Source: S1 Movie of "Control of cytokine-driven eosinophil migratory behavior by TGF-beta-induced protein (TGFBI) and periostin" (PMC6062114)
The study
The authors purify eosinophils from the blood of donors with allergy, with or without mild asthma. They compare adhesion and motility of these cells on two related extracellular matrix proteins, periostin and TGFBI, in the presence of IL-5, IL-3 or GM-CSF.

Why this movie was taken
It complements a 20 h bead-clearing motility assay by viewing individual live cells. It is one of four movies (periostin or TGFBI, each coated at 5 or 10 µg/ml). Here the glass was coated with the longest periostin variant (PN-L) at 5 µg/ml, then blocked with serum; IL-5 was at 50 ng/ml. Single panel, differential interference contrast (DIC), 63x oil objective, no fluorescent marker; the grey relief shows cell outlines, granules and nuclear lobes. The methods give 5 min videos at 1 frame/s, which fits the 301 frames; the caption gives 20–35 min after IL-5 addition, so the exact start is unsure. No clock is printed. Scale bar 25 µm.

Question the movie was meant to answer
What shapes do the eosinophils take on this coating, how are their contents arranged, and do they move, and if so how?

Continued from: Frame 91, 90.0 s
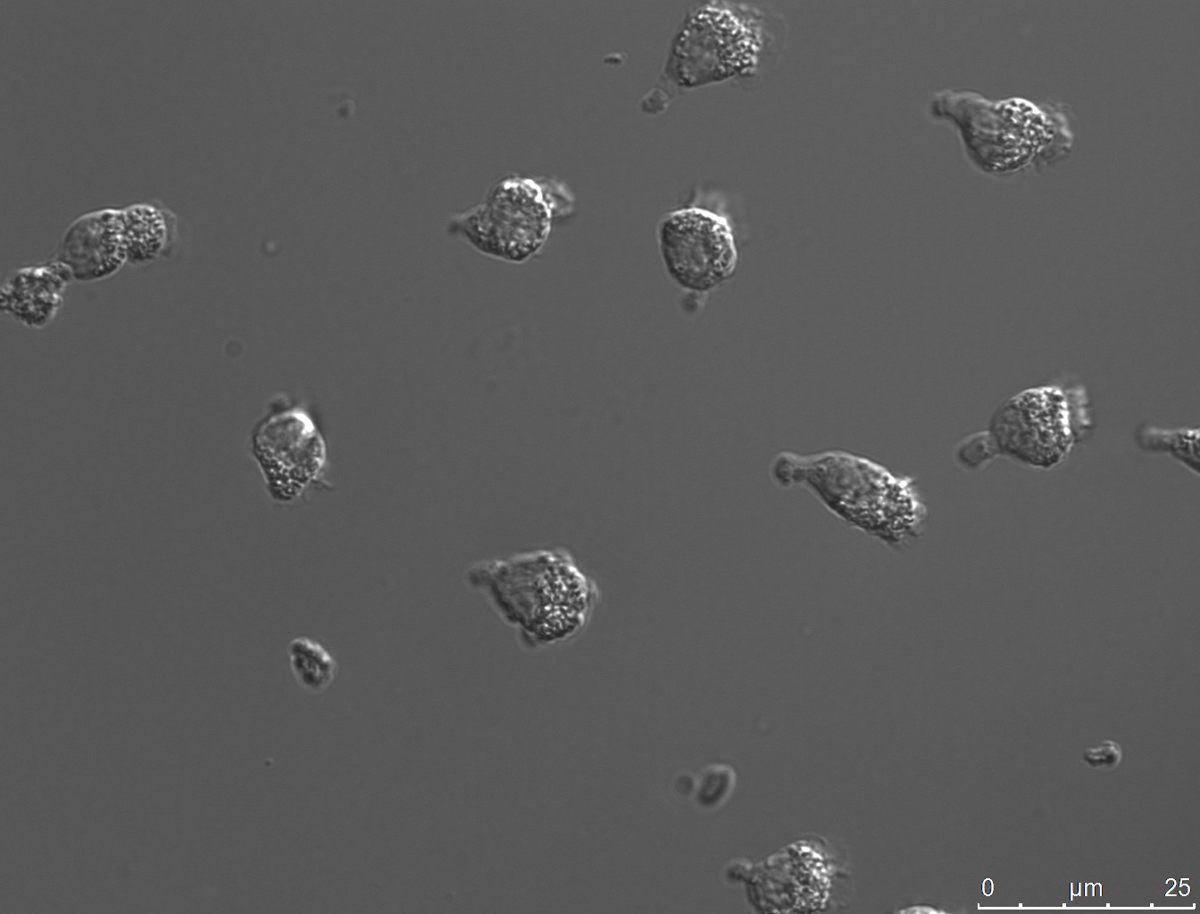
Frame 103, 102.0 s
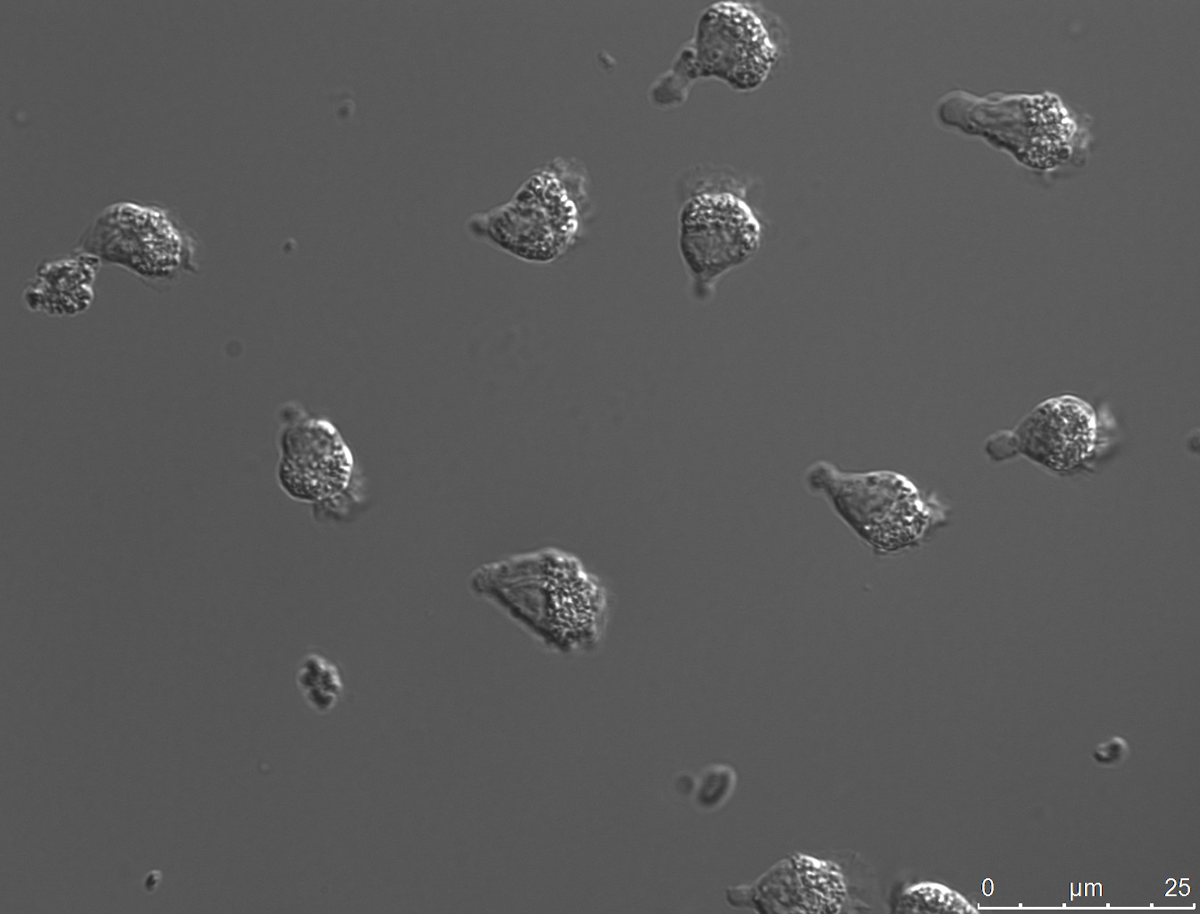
The eosinophils again separate granular cytoplasm from a slower rear, now in several cells at once. In the upper-right cell, granules pack behind the lamella by 96 s, then the smooth rear stretches into a broad tail. Its front gains about 2 µm while the knob barely moves. The smooth material is probably nucleus held back by rear adhesion, making a nucleopod-like arrangement plausible here, though DIC cannot identify nuclear lobes in the tail. The large central cell keeps its sorting as it draws into a similar wedge, and another cell packs granules behind a finger-bearing veil.

Elsewhere the rear catches up: the upper-left cell loses its waist within about 4 s. The rightmost knobbed cell advances body and knob together by roughly 3 µm, so a persistent knob need not be an anchor.

The cell facing across the majority now spreads a lower lamella, and its body shifts about 3–4 µm, mostly sideways in the majority's direction. Its renewed front is therefore followed by displacement, but along a different line.

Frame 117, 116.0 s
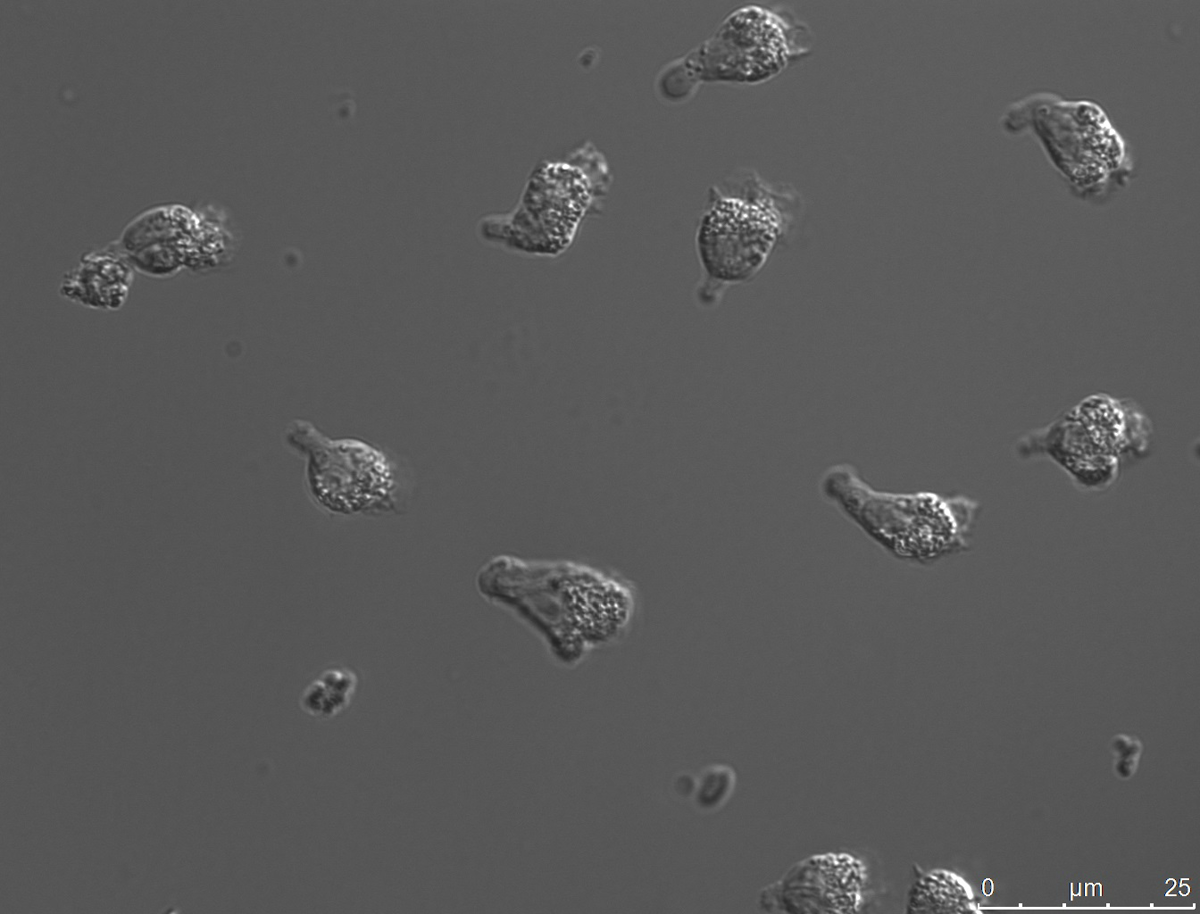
The eosinophils alternate between stretching and rear release, and the upper-right cell now completes the release. Its swollen tail and bent neck shorten as smooth material merges into the body by about 114 s. The knob advances about 7 µm, more than the front, while the granular front turns sideways. The material is probably nucleus drawn forward again, so the nucleopod-like tail I suggested was temporary. The large central cell still holds its stretch: its granular front gains about 3 µm while its main knob barely moves.

The cell that faced across the majority now steers toward them. Its lamella and granules shift to a new side and its body moves about 3–4 µm, stretching a stalked knob behind, so its earlier front direction was not fixed.

The elongated cell right of centre again fills a thin veil with granules. The upper-left cell regains its waist, smooth rear probably nuclear, as the small granular body touching it follows by about 4 µm, probably towed.

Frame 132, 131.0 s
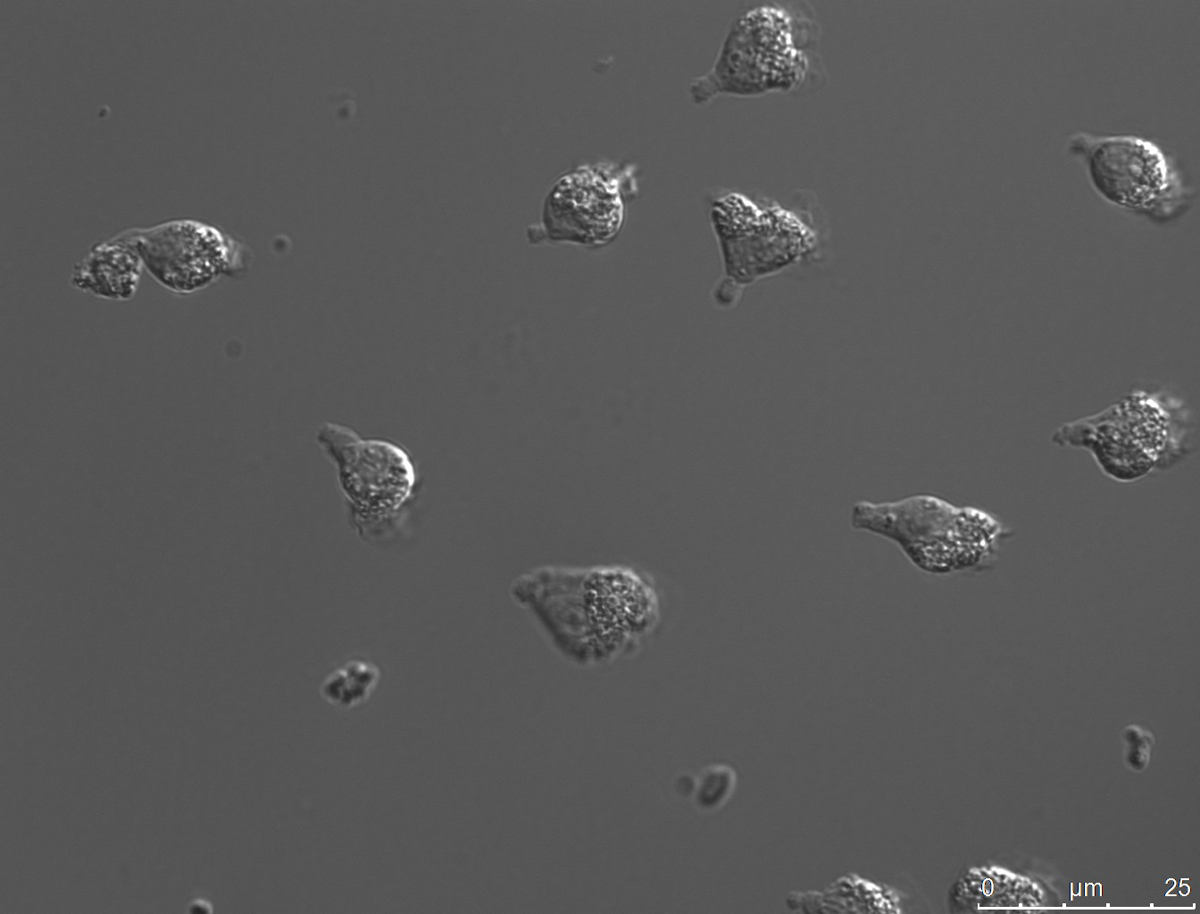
The eosinophils turn rear release into clear net crawling, with the upper-right cell covering most ground. Its tail finishes shortening by about 126 s as the body rounds, then a lamella opens again at one side; knob and front each gain about 7–8 µm. Rounding here is part of a step, so contraction and front renewal need not interrupt travel. The elongated cell right of centre and the rightmost cell also carry front and rear forward by about 4–5 µm.

The large central cell releases only one of its two tails: the secondary knob merges into the body while the main knob follows the front by about 3 µm. Granules stay packed ahead of a smooth, probably nuclear rear, so this arrangement can persist during crawling.

In the cell below the upper central one, granules fill two diverging lobes and the knob gains only about 2 µm, probably two competing fronts. The cell that had joined the majority puts its lamella back on its lower side, so its steering remains unsettled.

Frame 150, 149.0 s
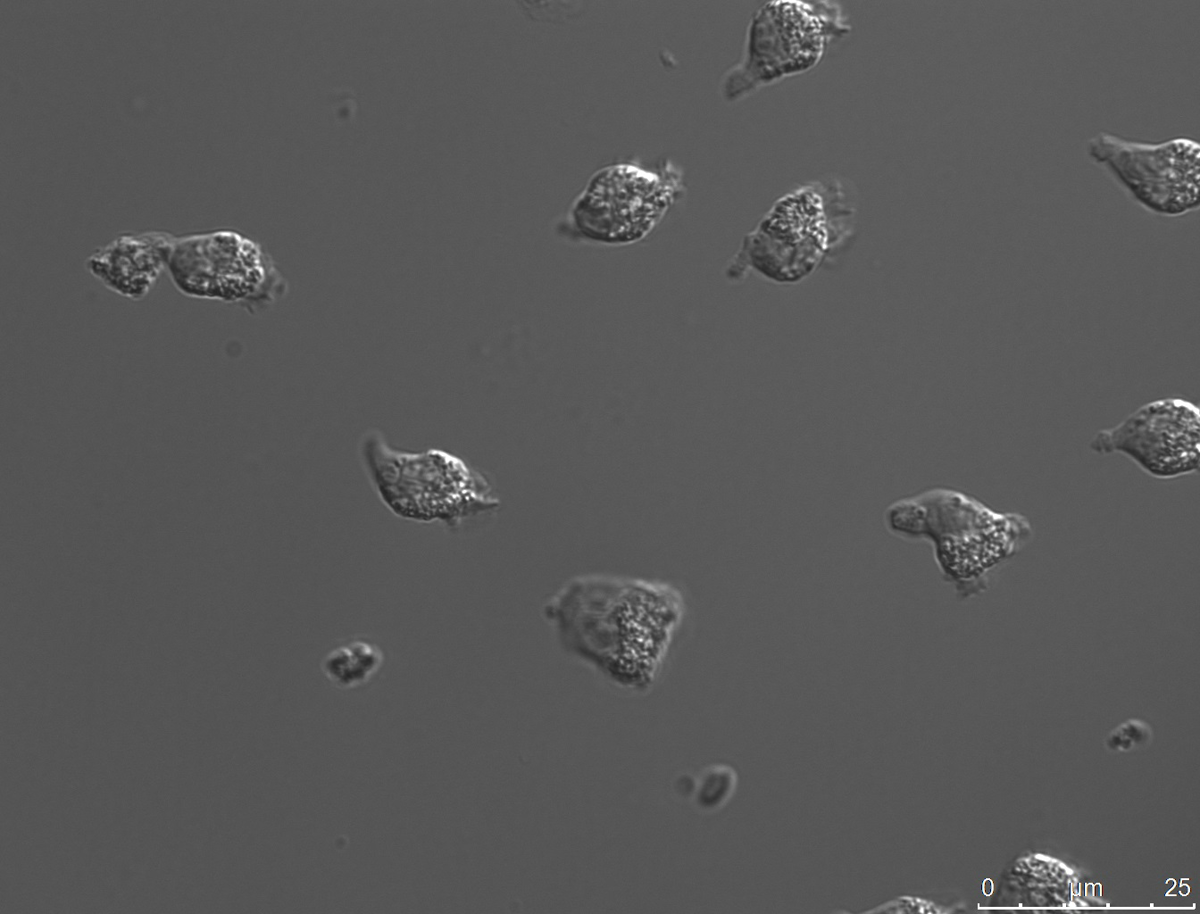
The eosinophils settle competing fronts, and granules follow the winner. In the cell below the upper central one, the left granular lobe is absorbed by about 140 s while the upper-right margin extends. Its granules then pack on that side, leaving a smoother rear, and the knob gains about 2 µm, which supports two competing fronts.

The cell whose steering was unsettled swings its lamella from its lower side toward the majority by about 137 s. Granules enter by 143 s, and body and rear advance about 5–6 µm, so repeated front replacement can yield real travel.

Polarity can also split again: the elongated cell right of centre sends granules into a lower lobe beside its older front, while its rear swells into a bulb and advances about 4 µm.

The upper-right cell restretches a smooth tail, front leading. The large central cell broadens, its probable nuclear region still behind the granules. A particle lying between cells stays put, so stage drift does not explain the travel.

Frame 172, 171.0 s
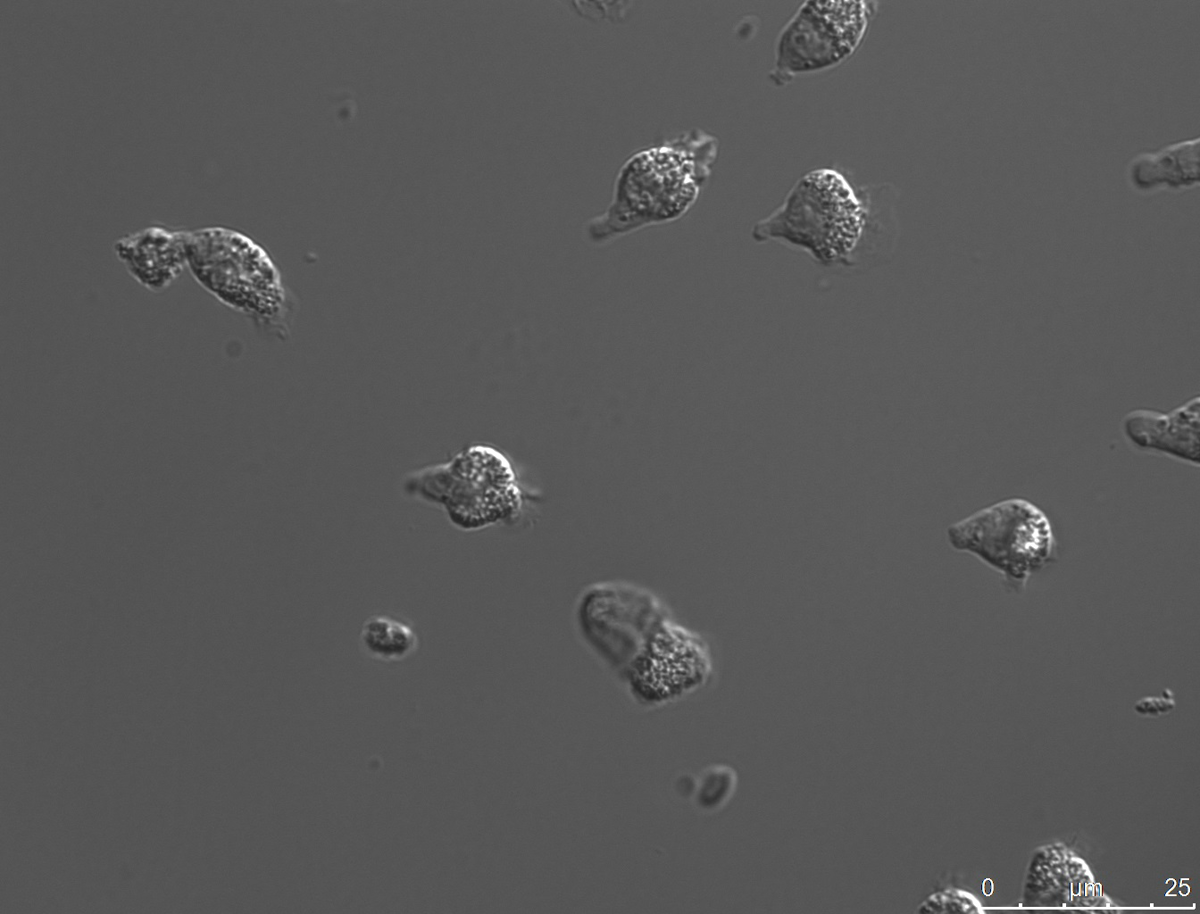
The large central eosinophil now shows the strongest sorting in the movie. Its small knob merges into the body by about 160 s, then a constriction deepens between a granule-packed front and a broad, smooth rear with an elongated inner contour. That contour is probably nucleus, making a nucleopod-like rear more plausible than in the small knobs. Front and rear still advance about 3–4 µm, so the segregated cell crawls as a unit.

The elongated cell right of centre resolves its split front by fusion: its two granular lobes join by about 160 s, and the swollen rear shrinks as it moves about 7 µm. Contraction probably gathers the contents as rear adhesion releases.

Two upper neighbours stretch behind their fronts. One extends a veil, then trails a narrowing tail; the other spreads a very thin fan with granules lined up behind it, and its knob gains about 5 µm. The upper-left cell bends its front downward while the small granular body stays attached and follows by 3–4 µm, supporting towing.

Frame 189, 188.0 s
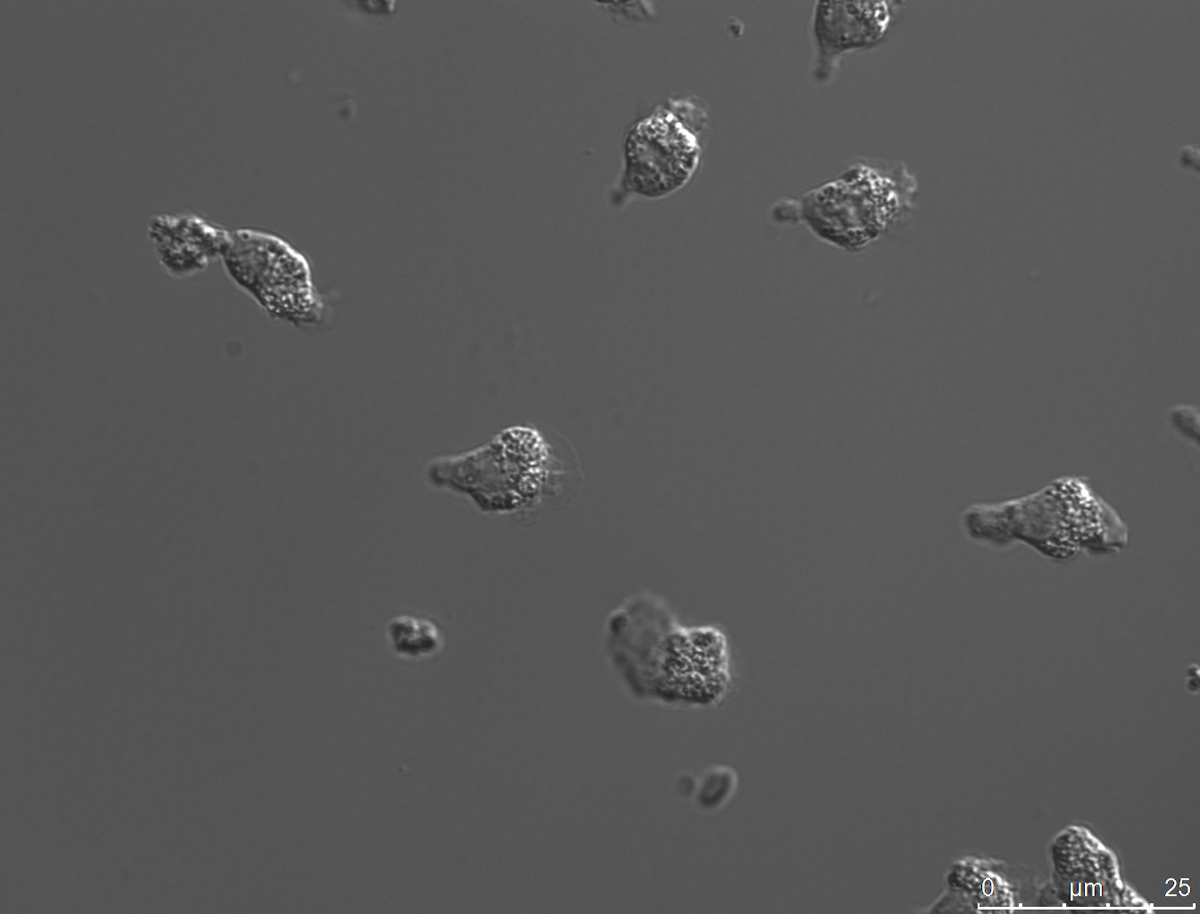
The elongated eosinophil right of centre shows the order of a forward step most plainly. Its front throws up a frilled, granule-poor sheet by 177 s, out of focus and so probably lifted off the periostin. Granules pour in by 180–182 s, and the front then broadens. It gains about 8 µm while the rear gains only 2 µm, leaving a smooth, stretched, probably nuclear rear. Actin probably opens the space, and contraction drives granular cytoplasm into it before the rear releases.

The cell left of centre spreads a thin, finely ribbed fan with granules packed behind, and its rear follows by about 3 µm. Two upper cells are in the recovery phase, drawing their tails in by about 5 µm.

The large central cell keeps its granules apart from its smooth rear, which gains about 3 µm. The elongated inner contour has faded, however, so identifying it as nucleus is less secure. The small granular body still follows the upper-left cell, but a loose particle drifts similarly, so towing may not act alone.

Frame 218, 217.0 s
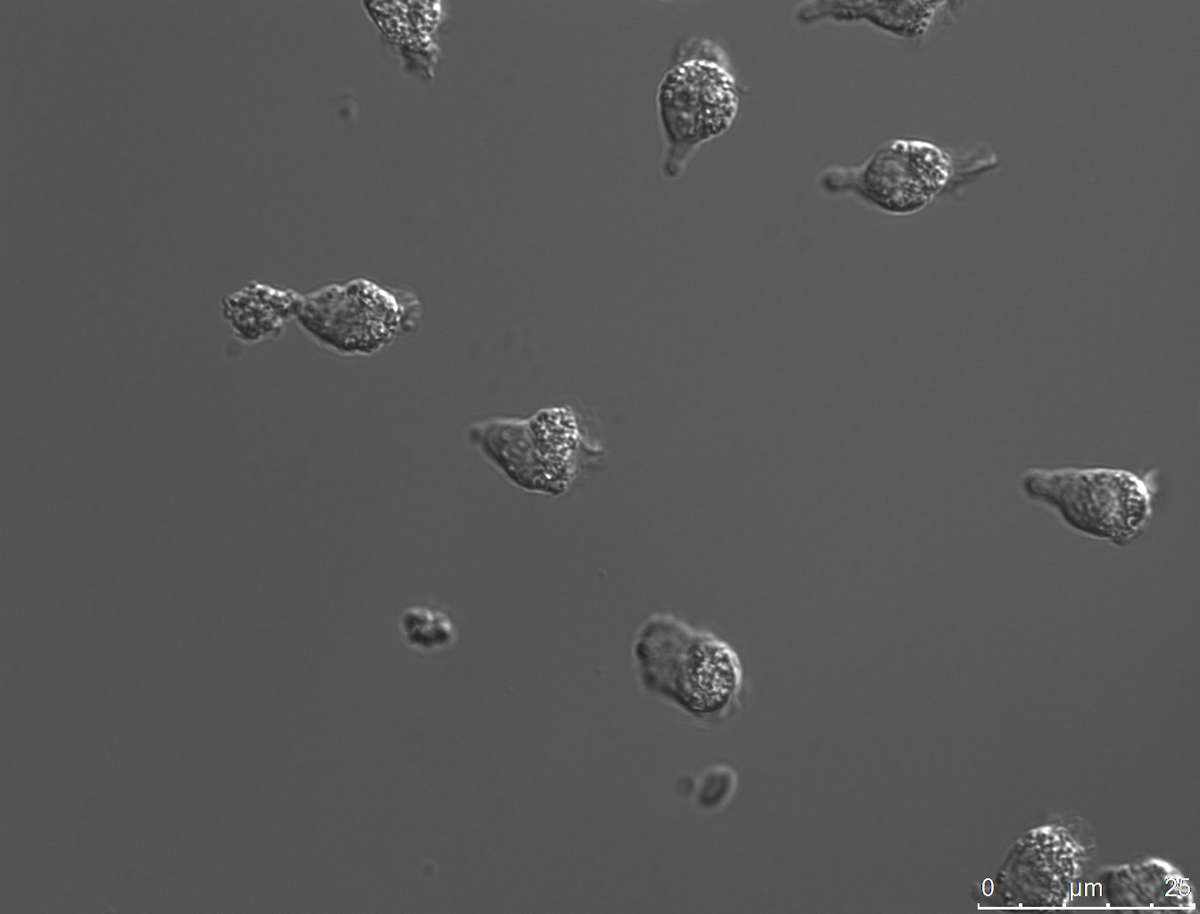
The eosinophils now show how firmly a crawling cell can pull. The upper-left cell stretches forward until about 207 s while the small granular body lags on a narrowing neck. By 209 s the cell has rounded and the body has swung after it by about 7 µm, going out of focus as it does. It probably lost its grip and lifted off the periostin as stored tension and contraction hauled it. Nearby loose particles stay put, so I now favour towing over the drift I suggested earlier.

The elongated cell at right completes its delayed rear release: its rear gains about 8 µm, more than its front, granules spread as it rounds, then gather ahead of a new smooth tail. Its upper neighbour travels about 7 µm, and its out-of-focus veil gives way to a stiff-looking, granule-free finger, probably a folded or bundled actin protrusion.

The cell left of centre re-sorts, packing granules ahead of a contoured, probably nuclear rear. The large central cell keeps its sorting while edging forward. A cell entering at the upper edge heads roughly at right angles to the majority.

